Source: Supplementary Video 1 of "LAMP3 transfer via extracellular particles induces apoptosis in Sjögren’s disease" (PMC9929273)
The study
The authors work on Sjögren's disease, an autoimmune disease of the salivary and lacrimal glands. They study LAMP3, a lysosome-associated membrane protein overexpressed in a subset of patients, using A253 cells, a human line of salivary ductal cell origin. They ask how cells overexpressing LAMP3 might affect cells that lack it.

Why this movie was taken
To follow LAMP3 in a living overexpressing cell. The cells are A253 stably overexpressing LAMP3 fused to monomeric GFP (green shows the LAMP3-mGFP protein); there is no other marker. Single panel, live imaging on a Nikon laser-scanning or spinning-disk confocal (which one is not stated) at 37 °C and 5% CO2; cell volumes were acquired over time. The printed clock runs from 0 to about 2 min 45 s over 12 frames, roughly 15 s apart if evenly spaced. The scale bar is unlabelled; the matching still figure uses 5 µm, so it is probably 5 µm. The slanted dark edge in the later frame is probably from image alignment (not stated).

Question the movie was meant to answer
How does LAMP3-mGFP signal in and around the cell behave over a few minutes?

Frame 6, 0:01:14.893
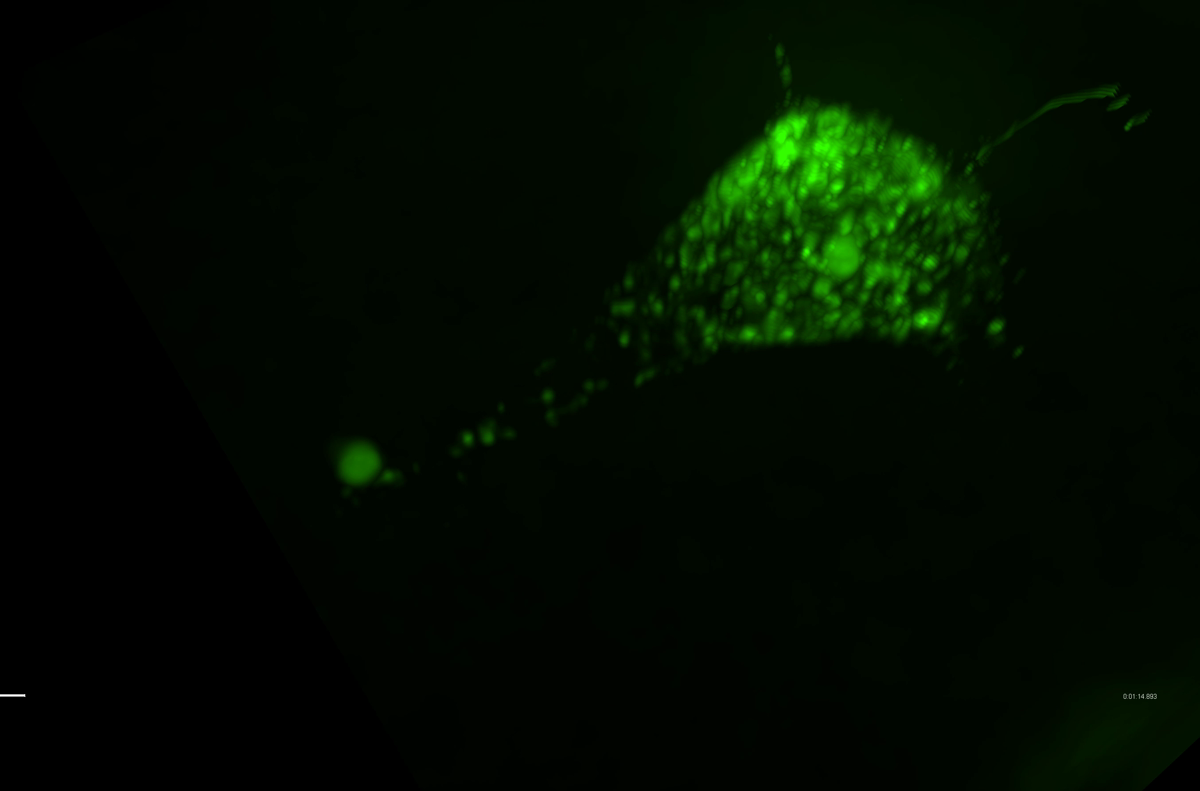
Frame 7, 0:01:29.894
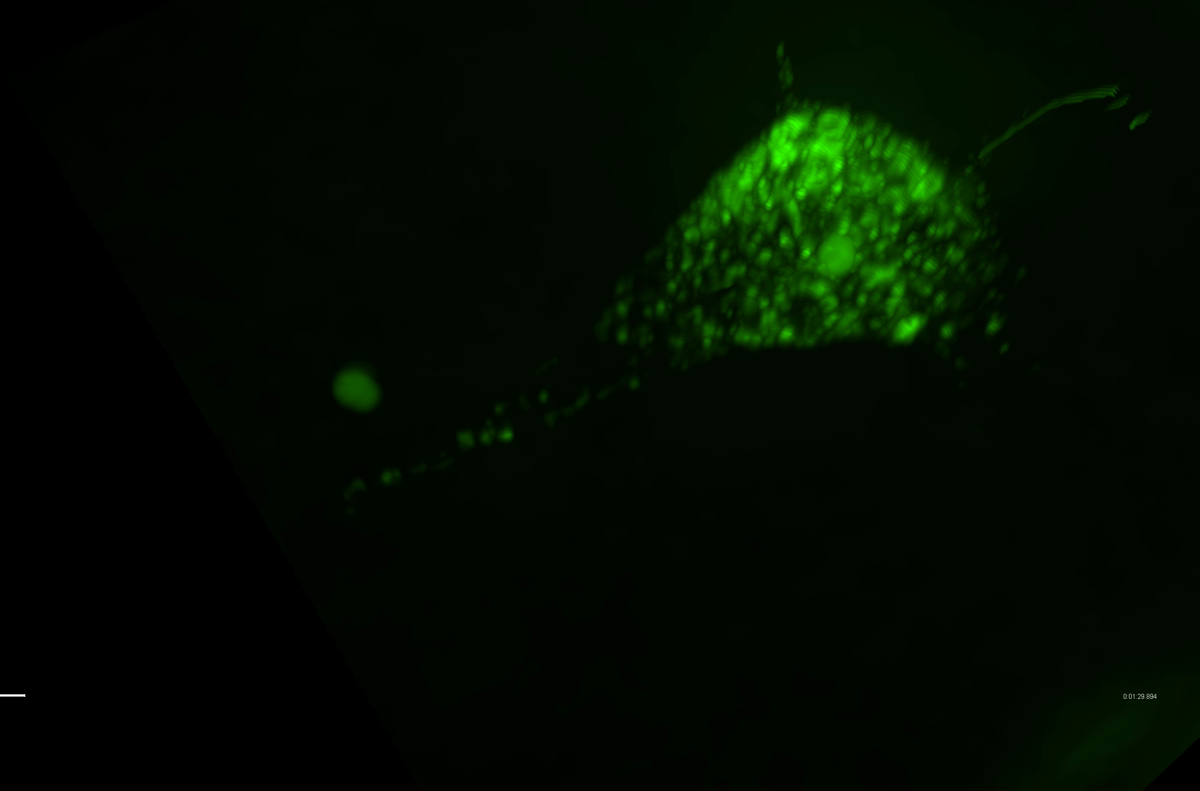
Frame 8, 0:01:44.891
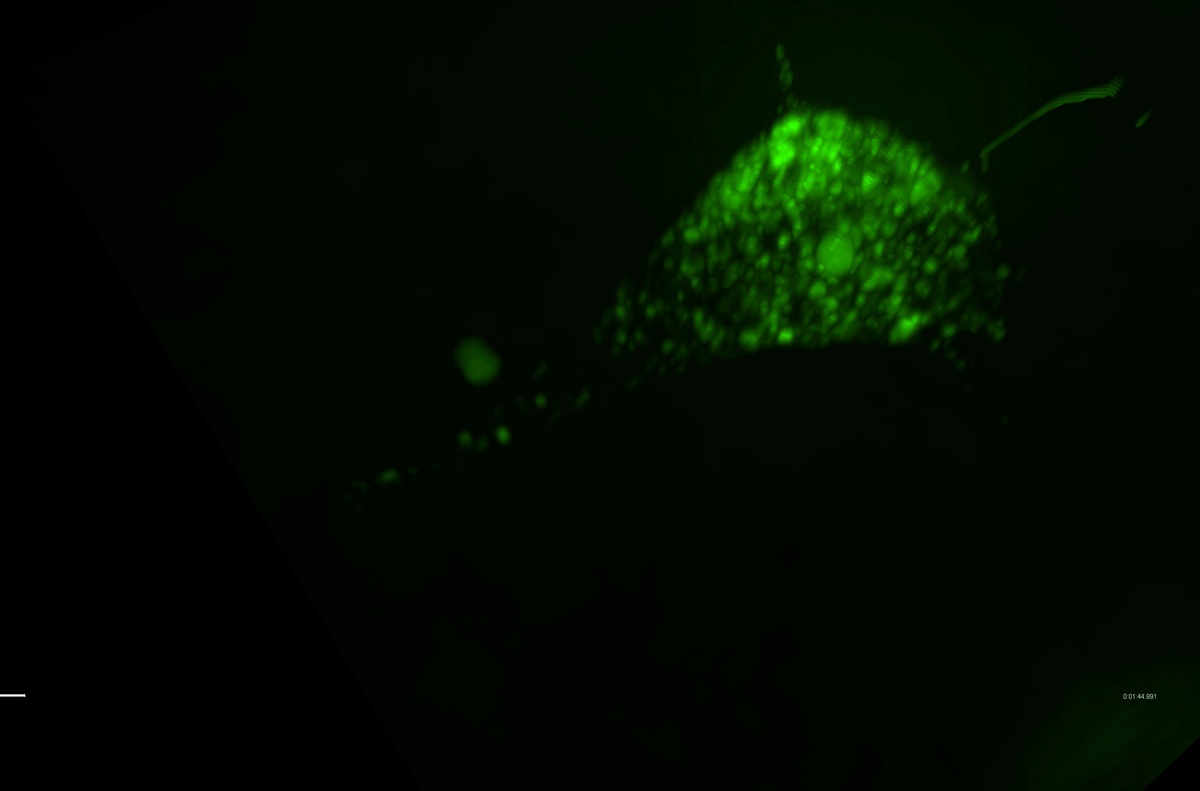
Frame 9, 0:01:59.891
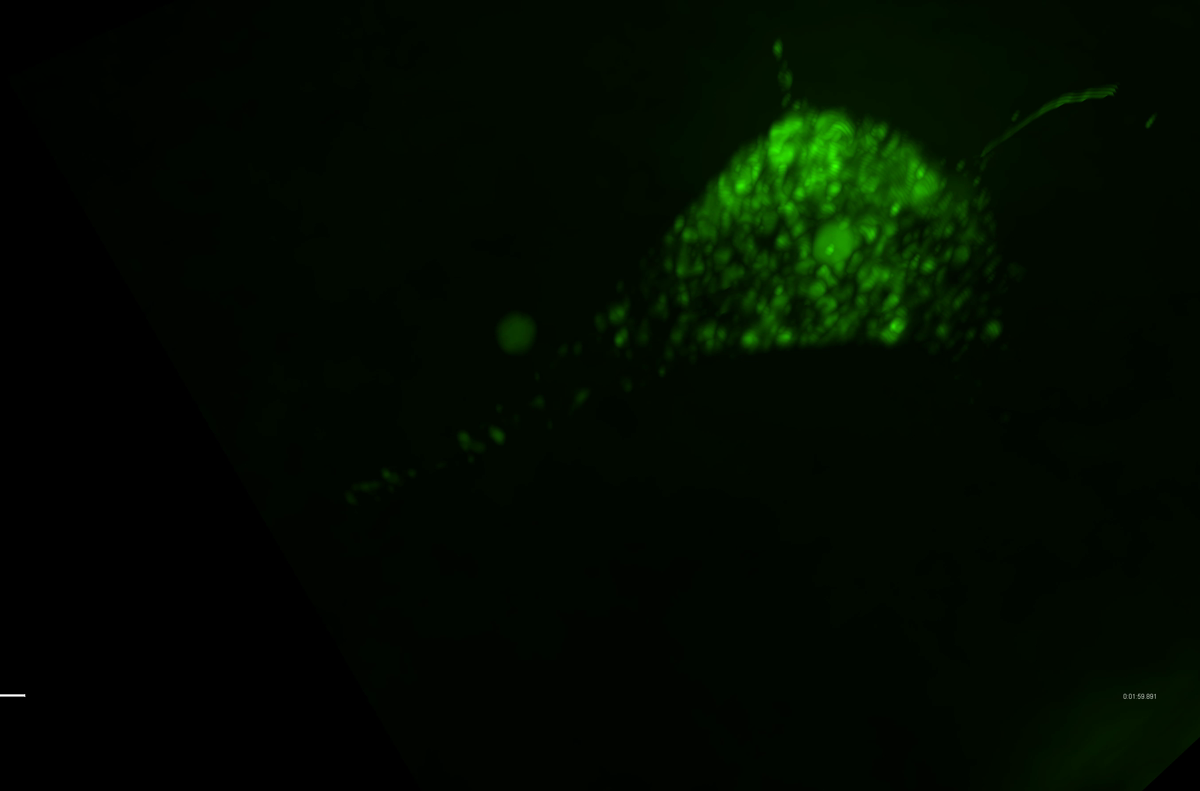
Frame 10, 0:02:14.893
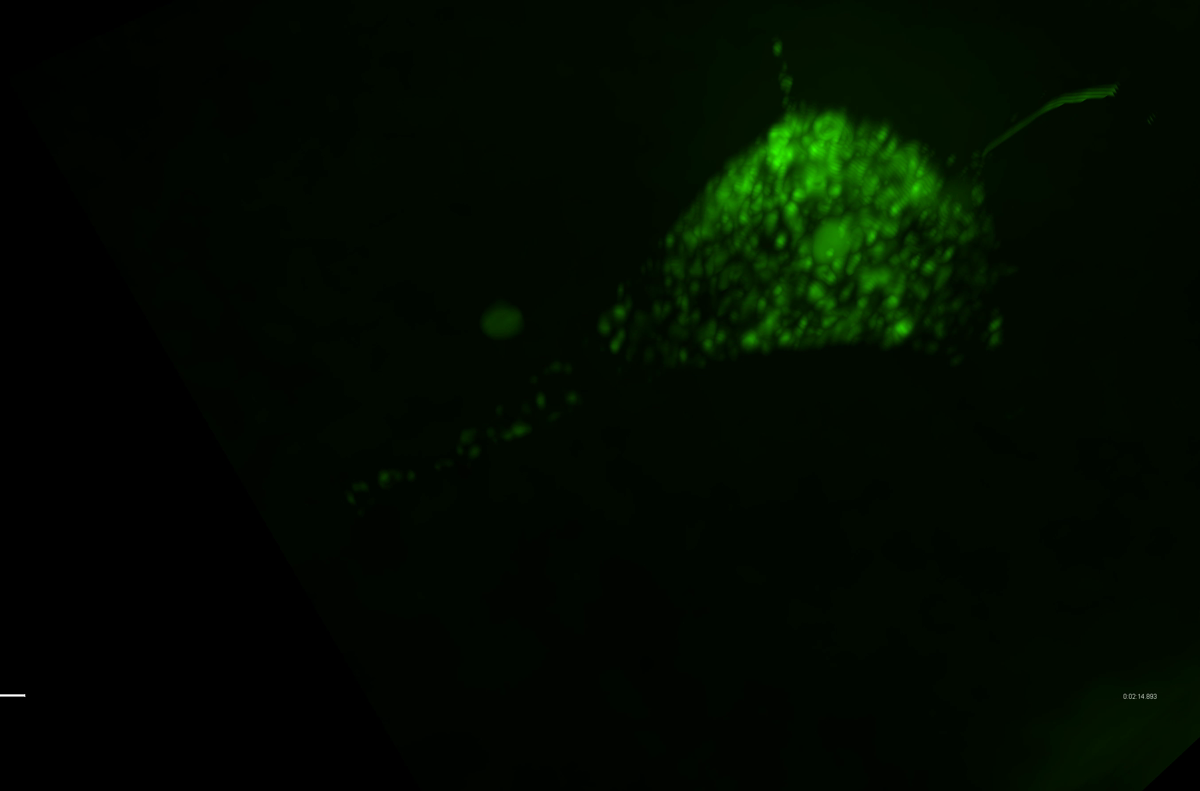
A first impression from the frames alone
A large LAMP3-mGFP body is loose in the medium, and its size and even filling match the large round body in the cell. Seen: a smooth, filled LAMP3-positive body is absent at 1:00 and present beside the process tip at 1:15. It then moves independently of the tip puncta and changes outline. It is close in size and texture to the large round body lying within the cell outline, which stays visible throughout, so the free body is not that one relocated. Established: released exosomes are far smaller; shed large vesicles, apoptotic bodies and cell fragments can be this big. Inference: LAMP3 may leave overexpressing cells in large packages as well as in small vesicles, which would be another way to affect cells lacking it. The resemblance also allows the reverse reading: the round body 'in' the cell may be a similar particle stuck to or engulfed by it. Neither shedding nor uptake was captured.

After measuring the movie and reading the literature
Loose glowing body drifts past; release unseen
A micrometre-sized glowing body really does float past the cell, but another loose body was already in view far from the process tip 45 seconds earlier and no release was caught, while the paper itself presents this movie as a particle leaving the cell.

What cannot be tested comes first: one cell in one movie, no z-slices, no membrane or death marker, no GFP-only control. The origin of the body and its dependence on LAMP3 therefore stay open.

From 1:15 a smooth green body, close in size to the large round body within the cell outline, is free beside the cell in 7 of 7 frames. It is real: it moves 19-125 pixels between frames while the cell stays within about 2 pixels, and its outline changes.

The first reader's statement that such a body is absent before 1:15 is incomplete. In frame 3 a somewhat smaller, dimmer body is loose about 680 pixels from the process tip, and a very faint spot follows in frame 4. It cannot be tracked to frame 6: nothing is found in frame 5, where even a body of 5 grey levels would have been detected in 20 of 20 trials. Two different particles, or one that left the imaged depth, are both possible.

Was it shed by the tip? In frame 5 there is no bud, and all signal in the tip region is 17,644 units against 95,481 in the body one frame later. The remaining tip puncta lose only a tenth between frames 5 and 6. Against my reading, they lose more by frame 7, and the body first appears touching the tip. A particle already loose in the medium is the best explanation, about 70%; its parent, this cell or another, is unknown.

The likeness to the inner body is partial: radii 20 and about 19 pixels at first, then 17. The free body's peak falls to 0.28 against 0.65 for the whole cell, but the tip puncta also fall to 0.28, so fading does not mark it out. Even filling is not decisive in a projected view. The inner body keeps its place apart from one small step, which suits a compartment or an attached particle.

The paper already presents this body: it cites the movie as LAMP3 leaving in an extracellular particle. Fig. 5D shows another, rounder cell with its particle already detached at time zero, and Fig. 8 draws budding. In Video 2 the green bodies were added by the experimenters. Earlier work from the group describes LAMP3 vesicles budding at the surface and preparations including apoptotic bodies; bodies of several micrometres are known from other cells.

Conclusion: genuine, and already in the source paper. What remains is a caution: the movie and figure show free particles near cells, not release.

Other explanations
1. Shed by the imaged process between 1:00 and 1:15: about 10%. For: contact with the tip in frame 6, and tip signal drops by frame 7. Against: too little visible signal at the tip and no bud in frame 5.
2. Released by the imaged cell outside the imaged volume or before the movie, then drifting in: about 15%. Not excluded.
3. Autofluorescent or non-LAMP3 debris: about 5%. No second channel or control.
4. Splice, drift or alignment artefact: under 1%.
Inner body, judged separately: enlarged compartment in the cell about 55%; particle stuck to or engulfed by the cell about 35%; other 10%. It keeps its place, which fits both. Even filling does not decide, since a hollow shell also looks filled in a projection (inference; the display mode is not stated).

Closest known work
Nearest: PMC9929273 (source, opened): same movie, same claim that LAMP3 leaves in a particle. What is left as new is only the caution that release is not captured, and the unreported resemblance to an inner body.
PMC7494869 (opened, passages): LAMP3-overexpressing cells, A253 included, show LAMP3 vesicles at or budding from the plasma membrane and release autoantigens in preparations that include apoptotic bodies; not live.
PMC8920330 (opened, passages): LAMP3 drives lysosomal exocytosis of HSP70; not large bodies.
PMC11805505 (opened, passages): all cell types studied release multivesicular large EVs, contents escaping within 40-260 s in live imaging; no LAMP3 in the passages read.
PMC10093843 (opened, passages): melanoma bodies from about 500 nm to over 10 um, like large oncosomes or apoptotic bodies.
PMC7699300 (abstract only): EVs up to 10 um, large ones often discarded in isolation.

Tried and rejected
Splice, drift or alignment: rejected. Inner body relocating: rejected, both present together. Faster fading as a special property of released bodies: withdrawn, because tip puncta fade as much (0.28). Bleaching, leaving the imaged volume and loss of contents cannot be told apart; the edge does not blur. One track through frames 2-3-4-6: attempted, fails at frame 5, where a body of 5 grey levels would have been found. Body built from the visible tip material: not supported, 5.4-fold too little signal.

